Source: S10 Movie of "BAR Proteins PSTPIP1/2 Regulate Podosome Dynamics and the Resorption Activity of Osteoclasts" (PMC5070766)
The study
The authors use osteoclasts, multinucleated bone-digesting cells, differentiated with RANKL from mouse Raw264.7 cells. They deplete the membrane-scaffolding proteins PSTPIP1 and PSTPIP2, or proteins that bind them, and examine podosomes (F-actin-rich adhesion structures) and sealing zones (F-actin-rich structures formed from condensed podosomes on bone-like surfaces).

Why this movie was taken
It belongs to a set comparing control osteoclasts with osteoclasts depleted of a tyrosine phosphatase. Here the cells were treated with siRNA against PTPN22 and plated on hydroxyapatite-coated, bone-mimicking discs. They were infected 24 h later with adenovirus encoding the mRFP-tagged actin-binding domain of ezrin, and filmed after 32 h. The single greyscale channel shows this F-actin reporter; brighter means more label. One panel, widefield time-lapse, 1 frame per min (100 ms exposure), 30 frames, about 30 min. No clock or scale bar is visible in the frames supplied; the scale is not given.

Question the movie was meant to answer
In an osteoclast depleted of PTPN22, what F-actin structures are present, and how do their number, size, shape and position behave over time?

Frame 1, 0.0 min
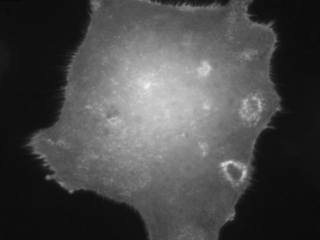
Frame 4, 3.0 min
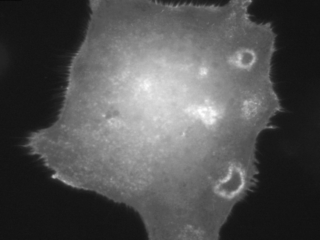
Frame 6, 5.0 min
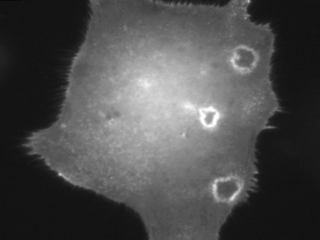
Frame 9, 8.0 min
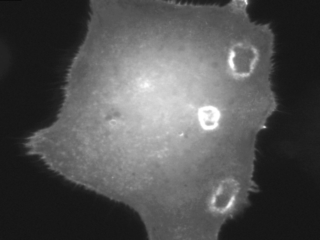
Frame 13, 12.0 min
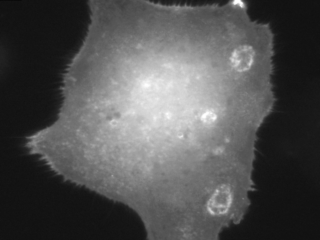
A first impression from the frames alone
Podosome groups return to the same places: the late clusters nearly repeat the layout at the start. Seen: at 0-1 min two faint groups lie one below the other right of the cell centre. The upper one becomes the middle ring (4-12 min) and is gone by about 14 min. A weak group reappears there at 19-21 min and disperses. At 27-29 min a strong cluster forms again at almost the same place, while a second cluster forms close to the lower faint 0 min group. The right-margin ring (17-27 min) also forms on the footprint of the dotted ring that dissolved by about 5 min. The notes counted one reused site; I count about three, after gaps of roughly 10 min or more. Inference: the cell or mineral surface may keep a local memory (leftover integrin or scaffold, altered mineral, topography, microtubule-delivered material) that outlives the visible actin. Chance and the limited ring-forming area remain alternatives.

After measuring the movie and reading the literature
Osteoclast actin clusters reappear at some old sites
In one filmed bone-digesting cell, 5 of 12 later actin clusters formed at three places where earlier clusters had vanished 4 to 15 minutes before, but four of seven vacated places stayed empty and the movie cannot show whether anything there remembers the earlier cluster.

The test that would decide the cause could not be run: there is one actin channel, no view of the mineral, no adhesion label, and half an hour of film. The memory idea is therefore untested, and what follows is about position only, in one cell.

An osteoclast on mineral makes and dismantles podosome clusters and small actin rings. Five of 12 late onsets fell on three places used before. Right of the cell centre, the site of the middle ring went dark and lit up again twice; a weaker site about 40 px below did the same twice; and the right-margin ring formed over a dissolved dotted ring. At the two interior sites the new onset lay 1-5 px from an old position, at the margin about 11 px. Drift is about 5 px and no frames repeat.

Much speaks against a simple return. Four of seven sites vacated by frame 19 stayed empty, including the brightest interior focus of the first frame. Six late clusters arose 15-51 px from any vacated site. The dark gaps were 4, 4, 6, 7 and 15 min, so 'ten minutes or more' is right once in five. Opening and closing patterns have no special match at zero shift.

Is it more than chance? Over the right part of the cell, 6 of 12 onsets within 12 px against 1.55 expected (p=0.0025); one of the six is a neighbour, not a claimed return. Confined to the band where clusters form, p is 0.028 at 8 px, 0.096 at 10, 0.024 at 12, 0.17 at 15, 0.25 at 20 and 0.42 at 28. Automated detection gave 0.012-0.06. Events were picked by eye and repeats are not independent, so these are optimistic.

Two of five other movies, both controls, have a similar event at one site each: S11, where the ring may only have dimmed, and S6, where large rings roam. The two sites traced in S8, the two in S9 and a second ring in S11 showed no clear return. Nothing ties reuse to PTPN22.

I favour standing preferred places over a trace left behind, by inference. The idea itself is known: beta2 integrin arrays host returning podosome cores in dendritic cells (PMC4179490), and MT1-MMP islets are called memory devices by title. What is left is the scale and the cell type. The paper's text reports rare, small, quickly collapsing rings and measures diameter, not position; S4 Fig, which shows this experiment, was not supplied.

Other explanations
1. True local memory in residual adhesion material such as an integrin framework or MT1-MMP islets (about 20%). For: integrin framework reported for single podosome cores (PMC4179490, passages read), MT1-MMP islets by title only (PMC4828691); returns at A and B within 1-5 px. Against: 4 of 7 vacated sites not reused; no such label here. Not separable from the best explanation with this movie.
2. Chance within a small permitted area plus picking out the matches (about 17%). For: in the cluster-forming band p=0.10 at 10 px and 0.17-0.42 at 15-28 px; few, non-independent events chosen by eye. Against: p=0.0025 at 12 px in the right part; p=0.024-0.028 at 12 and 8 px in the band. That band was itself drawn from the events, which makes it strict.
3. Sub-threshold persistence: the cluster only dimmed or defocused (about 3% here, higher for S11). For: A stays at 0.10 at frames 16-18, the upper end of controls, under bright haze. Against: B at 0.04-0.05, control level, for 9 frames.
4. Drift, spliced frames or fixed camera pattern: unlikely. Smallest mean frame-to-frame change 2.6 grey levels; slow drift about 5 px; clusters have changing dotted texture.

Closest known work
PMC4179490 (opened, passages) is the nearest opened: in dendritic cells a long-lived beta2 integrin array hosts repeated podosome cores; about 17+/-3% of sites saw actin cores return to the same location. Same: actin leaves and returns to one place. Differs: single cores inside a living cluster, another cell type, scaffold imaged. Left as new: the scale (whole clusters and small rings) and the setting (osteoclast on mineral), in one cell, without any scaffold seen.
PMC4828691 (not opened; title read in the reference list of PMC10494930): 'Metalloproteinase MT1-MMP islets act as memory devices for podosome reemergence'. The memory idea is in print; cell type and scale were not checked here.
PMC3230604 (opened in part): osteoclast sealing zones need continuous local adhesiveness; no recurrence of whole rings in the part read, and a keyword search had no match.
PMC5979552 (passages): sealing-zone review; no site reuse in those passages.

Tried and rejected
Layout cross-correlation of opening and closing frames: no unique match at zero shift. Automated event detection over the whole cell gives p<0.001 but is inflated by faint flickering spots in the left half, so it is not relied on. Automated event tests on the other movies ran in a check, but their output was cut off and is not used; site traces replaced them. Duplicate or spliced frames: none. Drift as the cause: about 5 px, far less than the spacing between sites.

